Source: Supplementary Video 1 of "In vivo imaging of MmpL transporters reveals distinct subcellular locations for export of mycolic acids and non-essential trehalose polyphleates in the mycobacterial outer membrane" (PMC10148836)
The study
The authors use live fluorescence microscopy of the rod-shaped bacterium Mycobacterium smegmatis to find where two lipid transporters of the plasma membrane, MmpL3 (mycolic acid export) and MmpL10 (trehalose polyphleate export), sit in growing cells, and compare them with Wag31, a protein that regulates cell elongation and organises cell wall synthesis.

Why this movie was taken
Wag31 serves as the cell cycle marker. The strain is wild type carrying plasmid pNL3Wag, which expresses both MmpL3-mVenus and Wag31-mCherry; native untagged Wag31 is also present. This movie shows only the Wag31-mCherry channel (red) in a single panel; the MmpL3-mVenus channel is in a separate movie. The bacteria are followed by time-lapse over several cell cycles with a 100x objective, probably on an agarose pad of growth medium. There are 61 frames; the frame interval and scale are not given, and no clock or scale bar is visible in the frames seen.

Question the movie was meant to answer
Where is Wag31 in the cells, and does its distribution change as they grow and divide?

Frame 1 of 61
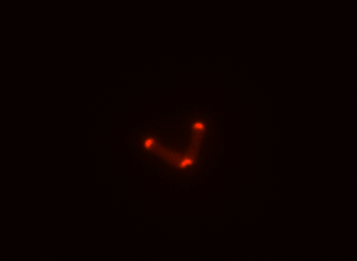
Mycobacterium smegmatis elongates by inserting new wall at its poles rather than along its sidewalls, and Wag31 helps organise that growth. Wag31 is a DivIVA-family coiled-coil protein; in other work such proteins assemble into clusters on strongly curved membrane, and Wag31 is required for polar elongation, with more of it at the faster-growing old pole. It also gathers at the division site, so each daughter inherits a cluster at its new pole. Wag31-mCherry can therefore mark both the poles and the approach of division, the timing reference for MmpL3. Because native Wag31 is also present, the tag reports only part of the pool.

Here, two rod-shaped sister cells have most likely just divided and remain hinged at their new poles. They meet at a sharp angle, as expected after the V-snapping with which mycobacterial daughters abruptly separate, though the snap itself is not seen. Wag31 is concentrated at both free ends, presumably the old poles, and in an elongated, two-lobed patch at the junction, probably one cluster per new pole side by side. A weak signal fills the cell bodies, consistent with a dispersed pool, and neither cell has a distinct midcell band, so neither shows Wag31 assembled for another division.

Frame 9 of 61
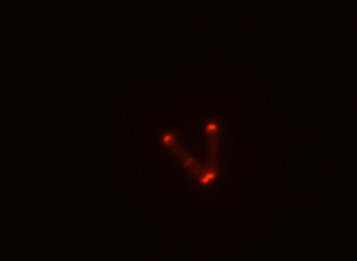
Both sisters have elongated by roughly a third while keeping Wag31 at their poles, and the longer one has now begun to assemble Wag31 at its next division site. A faint band spans that cell's width; it was not distinct in the preceding frames, so recruitment looks recent. The band lies slightly closer to the junction than to the free end, consistent with more growth on the presumed old-pole side, although uneven septum placement could also explain it. In other work Wag31 reaches the septum late, just before division (PMC9878328), recruited perhaps by the negatively curved membrane there, so a septum is probably already present or closing. The shorter sister has no band, so the two are out of step.

The Wag31 patch at the junction is longer and at least 10 per cent brighter, while the longer sister's old pole has lost about a quarter of its signal and the total in the field is level. The brightest spots are clipped, so these figures are rough, but they suggest that some Wag31 moves from the old pole to maturing new poles, as photoconversion showed in other work (PMC6978421). The angle between the sisters narrows steadily, probably because they pivot around this persistent attachment as they grow.

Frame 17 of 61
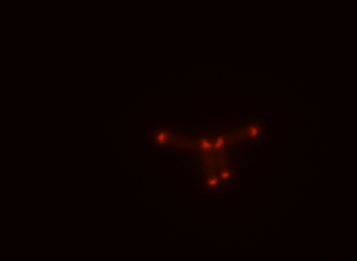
Both sisters have now divided, giving four cells, and in each sister Wag31 reached the division site before the daughters separated. The longer sister's band strengthened, then the cell bent sharply at it by frame 12. The shorter one showed a faint band by frame 11 and bent there by frame 13, so the two were only slightly out of step. Such abrupt kinking fits V-snapping, in which the outer wall joining two daughters is thought to break suddenly under stress. The outer daughters then swing wider more slowly, probably pushed by continued growth.

Each band has become an angled, partly two-lobed patch at the bend, probably one cluster per new pole. The earlier junction patch has resolved into two spots, supporting the one-cluster-per-pole reading; these poles are now the old poles of the inner, side-by-side cells. All four daughters are elongating, with Wag31 at both ends and no new midcell bands. The longer sister's old pole lost about a quarter of its signal between frames 9 and 11, and the shorter sister's more than a third between frames 10 and 17, yet total Wag31 did not fall. Bleaching or focus alone would lower the total too, so Wag31 probably shifts toward the division sites and new poles, with new synthesis keeping the total up.

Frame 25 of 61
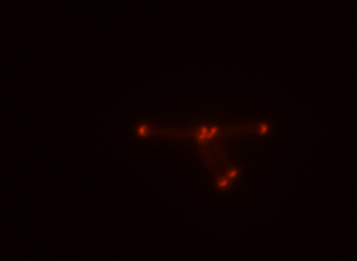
All four daughters are in the elongating part of their cycle. Each has lengthened by roughly a third or slightly more, with Wag31 still at both ends and no midcell band, so none shows recruitment to its next division site. Inner and outer cells grow by similar amounts. The free-end clusters of the inner cells, which were new poles one generation ago, therefore mark cells extending about as well as those with older poles, though whole-cell length cannot show which end adds the wall.

Around frame 24 the outer cells come nearly into line, and the last division patches resolve into closely packed spots, most clearly on the longer sister's side. This fits four new poles, each with its own Wag31 cluster, probably separating as daughter ends round up and slide past one another. The inner pair leans together toward one outer cell, narrowing that angle, presumably as growth pushes against persistent contacts. Polar signal stays roughly level, so the earlier dimming has not clearly continued.

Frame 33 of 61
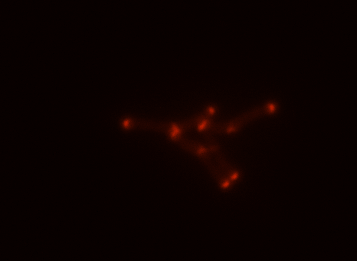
A second round of division is under way, and Wag31 again reaches each division site before that cell bends. Both outer cells, which carry the older poles, gain bands by frame 28, one inner cell by about frame 30 and its neighbour only by frame 33, faintly. This order fits other work in which old-pole daughters divide sooner, but four cells cannot establish it. One outer cell bends at its band at frame 30, the other at frame 31 and the first inner cell at frame 33, each within a single frame, probably by V-snapping. In all three, the segment keeping the older pole is longer, as expected if that pole adds more wall.

The central patch breaks apart as the first outer cell's bend carries its inner pole past a neighbour at frame 30, and as the snapping inner cell swings its pole away to the first outer cell's division site at frame 33. Each departing end carries its own Wag31 spot, confirming that the patch was several polar clusters. The outer cells' existing poles lose at most about 15 per cent of their Wag31 while the division sites load, and the total signal rises, so recruitment probably draws largely on dispersed or newly made protein.

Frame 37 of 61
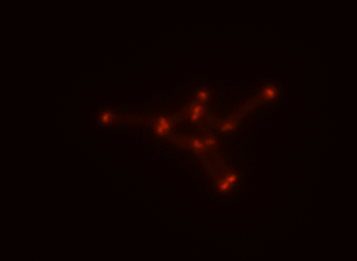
The three cells that had already bent are now in post-division growth, while the last inner cell is still loading Wag31 at its division site. Its faint band becomes a distinct patch by about frame 35 and persists, but the cell shows no sharp bend. Its septum may be closing before the outer wall breaks, or tightly packed neighbours may be masking separation. This delay shows again that Wag31 recruitment precedes visible snapping.

In the other three, the angle at each division site narrows gradually rather than in another jump, consistent with daughters elongating and pivoting around a remaining contact. The daughters lengthen by roughly 15–20 per cent, keep Wag31 at both ends and have no new midcell bands. The contact between the second inner cell and its neighbouring outer-derived daughter resolves into two spots by frame 37, and the cluster where the other outer cell divided becomes three-lobed. Both fit separate Wag31 clusters on abutting poles, and neither marks a new division site.

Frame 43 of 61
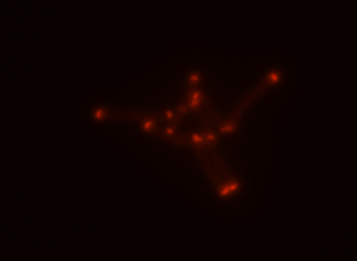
The daughters are mostly elongating, and the three-lobed cluster now resolves into three poles sliding apart, confirming that each lobe was a separate polar Wag31 cluster. Cell outlines suggest that two cells still share a division contact only loosely: one outer cell's older-pole daughter pushes its newer pole past the oppositely moving end of an inner-derived cell, while its sister's end is displaced beside them. The steady movement fits growth-driven sliding rather than another snap. Traced between poles, cells lengthen by roughly 20–30 per cent, keeping Wag31 at both ends.

By frame 43 a faint Wag31 spot appears near the middle of that outer cell's younger-pole daughter, where no neighbouring pole is expected, so it is probably the first recruitment for a third round of division. Its older-pole sister, though longer, has no band, which does not fit the suggested order of older-pole cells dividing first. The last inner cell keeps its distinct patch but remains nearly straight, so its separation is still unresolved.

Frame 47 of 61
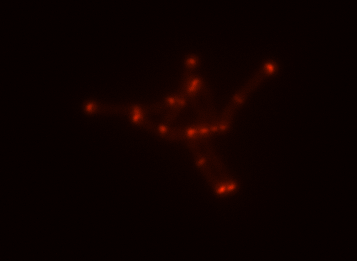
A third round of division is spreading, with at least three more cells loading Wag31 between their poles. The older-pole daughter of the first inner cell and that of one outer cell gain faint bands by frame 45, and the other outer cell's by frame 46. The second of these overlaps a neighbour's pole, but its persistence near midcell supports recruitment. The first band, seen at frame 43, persists and strengthens, confirming its assignment. None of these cells kinks sharply, so Wag31 again arrives before visible separation. The first inner cell's younger-pole daughter is probably preparing to divide too: MmpL3 in the same cells marks a site along it from frame 45, but an abutting pole hides most of any Wag31 there.

The three clear additions are all older-pole daughters, reviving the idea that these divide sooner, although the first cell to load remains an exception. In both outer cells the older-pole segment is longer, as expected if that pole grows faster; the inner-derived cell's band is nearly central.

The paired poles from the second outer cell's last division resolve into two Wag31 spots. The last inner cell still bends only slightly at its patch, leaving its separation unresolved.

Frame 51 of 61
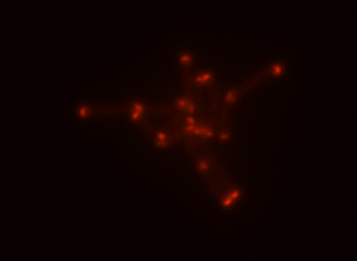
Three third-round cells now bend at their division sites, again after Wag31 has begun to appear there. The second outer cell's older-pole daughter bends modestly through frame 48, kinks clearly by frame 49, probably by V-snapping, then folds more slowly. Its older-pole segment remains longer, and its inner pole pulls away from the central row, opening a gap beside its former partner. This supports separate Wag31 clusters on paired poles.

The first inner cell's younger-pole daughter also kinks abruptly at frame 49. Its Wag31, until now masked by a neighbour's pole, emerges as a second lobe at frames 48–49, and its inner half swings round, which explains the polar spot that leaves the central row. The first outer cell's younger-pole daughter, the first to load, instead bends progressively, from roughly 20 to 50 degrees between frames 47 and 51, while its far pole stays free at the colony edge; it may have separated without a clear snap.

The first inner cell's older-pole daughter strengthens its midcell patch but stays straight, as does the first outer cell's older-pole daughter, whose site overlaps a neighbour. Both are probably still completing division. Polar Wag31 persists throughout, while crowding leaves the last inner cell's separation unresolved.

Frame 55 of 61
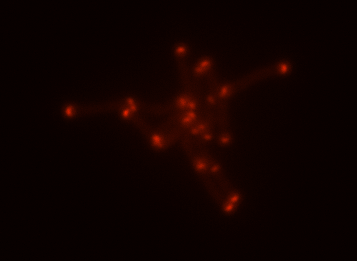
Wag31 recruitment now reaches two more cells. In the last inner cell's older-pole daughter, a faint spot appears by frame 54 and strengthens, about midway between its older pole and the previous division patch. That placement means the old patch now behaves as a cell end, the best evidence yet that this parent had divided although packing hid any snap. It loaded late last round, and this daughter again loads later than its neighbour, fitting carry-over of division timing.

Another spot, visible by frame 53, lies midway along the second outer cell's younger-pole daughter, which curves beside the folded older-pole pair. It loads about seven frames after its older-pole sister did.

In the three bent pairs, the daughters lengthen by roughly 15–25 per cent and fold gradually closer, consistent with growth around a remaining contact. The central row separates into distinct spots as poles slide apart. The first inner cell's older-pole daughter brightens at midcell but stays nearly straight, while the first outer cell's older-pole site becomes three-lobed, probably two nascent poles plus the neighbour's, with no clear kink yet.

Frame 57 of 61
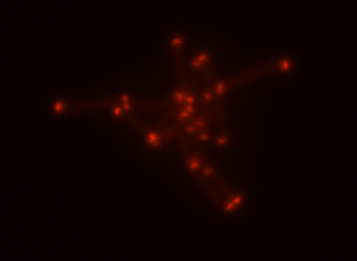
No cell clearly starts loading Wag31 at a new site here; the microcolony mainly elongates while existing division sites mature. The folded second-outer pair's daughters each lengthen by roughly 6–8 per cent between their poles, and the bent pairs close little further. The younger recruitment site beside the folded pair becomes rounder and brighter, confirming that it persists. The last inner cell's older-pole site also persists, but does not clearly strengthen.

The older-pole daughters of the two inner cells, lying side by side, now bow. Their outer poles draw nearly level and the angle at each Wag31 site grows progressively over both steps. Growth against crowded neighbours probably bends them together, since their bodies curve too; early separation remains possible, but this is no snap.

At the first outer cell's older-pole site, the three Wag31 spots spread apart, supporting two nascent poles plus a departing neighbour's, though the cell stays nearly straight. Central spots also move apart, consistent with sliding poles that keep their own Wag31.

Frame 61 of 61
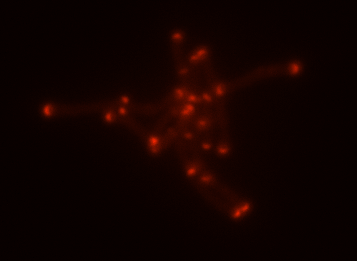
Growth continues while Wag31 recruitment begins a fourth round. A faint spot appears by frame 59 and strengthens through frame 61 about midway along a daughter of the first outer cell's younger-pole cell, the one keeping its free pole at the colony edge. Its parent was the first to load in round three, at frame 43, so about 16 frames separate the two loadings. In frame 61 only, an even fainter spot lies halfway along the inner daughter of the first inner cell's younger-pole cell. One frame of Wag31 cannot confirm it alone, but MmpL3 in the same cells already marks both sites, from frames 58 and 60, so both are probably real division sites.

The site where that inner-derived parent bent shows two lobes, fitting separate new poles. The first inner cell's older-pole site brightens by about a third, while the last inner cell's changes little. Both bowing cells bend further without a snap as their outer segments lengthen by 13–18 per cent. The first outer cell's older-pole site keeps spreading, so its daughters may have separated without visible kinking.

Overall, Wag31 persists at growing poles and repeatedly joins division sites before visible separation, then remains at the resulting new poles.

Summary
Mycobacterium smegmatis* lengthens at its poles, and Wag31, known from other work to be needed for this, marks both cell ends throughout the movie. At frame 1, two sisters, probably newly divided, lie hinged at their new poles. Both elongate. The longer loads Wag31 at its division site by frame 9 and the shorter by frame 11; they bend sharply by frames 12 and 13, probably by V-snapping, giving four cells. The division-site patches later resolve into separate spots, so each daughter probably starts with Wag31 at its new pole. In the second round, sites load at about frames 27–33 and three cells bend at frames 30, 31 and 33; the fourth divides without a visible snap. A less synchronous third round starts at frame 43: two cells kink at frame 49, a third bends gradually, and others are still loading or maturing by frame 61. A fourth round begins at about frame 59. Growth pushes attached cells into folds and slides poles past one another, giving a crowded microcolony whose boundaries are hard to follow from Wag31 alone.

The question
Wag31 sits mainly at both poles, with a weak dispersed pool in the cell body, and its distribution changes with the cell cycle. During elongation it is essentially polar (frame 25). Before visible separation it also joins the division site (frames 9, 27–33 and 43–47), then remains at the paired new poles (frames 17, 25 and 51). During the first round the old poles lose roughly 40 per cent of their signal without a fall in the total, so Wag31 probably shifts to newer sites, as photoconversion showed elsewhere (PMC6978421). The movie answers this clearly in outline. It answers only partly for exact timing and relative amounts: this channel has no membrane or septum marker and no time scale, late crowding overlaps poles, the brightest early spots are clipped, and untagged Wag31 is invisible. MmpL3 is shown only in the companion recording of the same cells, where it marks division sites up to several frames before Wag31.

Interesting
First, where both events are clear, a sharp bend follows visible Wag31 loading by about two to four frames, yet one crowded inner cell (frames 33–55) never visibly snaps. Neighbours may mechanically restrain the final break. The variable outcome is fairly clear, its cause a guess; comparing isolated and confined cells with a membrane dye would test it.

Second, in several dividing cells the segment keeping the older pole is longer (frames 33, 47 and 51). Faster old-pole growth, known from other work (PMC5871693), would explain this, as would off-centre septation. I am moderately sure of the asymmetry; pulse-chase labelling with fluorescent D-amino acids would show where wall was added.

Third, the older-pole sister usually loads first (frames 27 against 29 and 28 against 33 for the first-round pairs, 46 against 53 for the second outer cell's daughters), but the first outer cell's daughters reverse this by a frame (43 against 44). The last inner cell also loads late (frame 33), as does its older-pole daughter (frame 54), hinting at inherited timing. Confidence is low, with so few lineages; tracking many in microfluidic channels, with a chromosome replication marker, would test it.

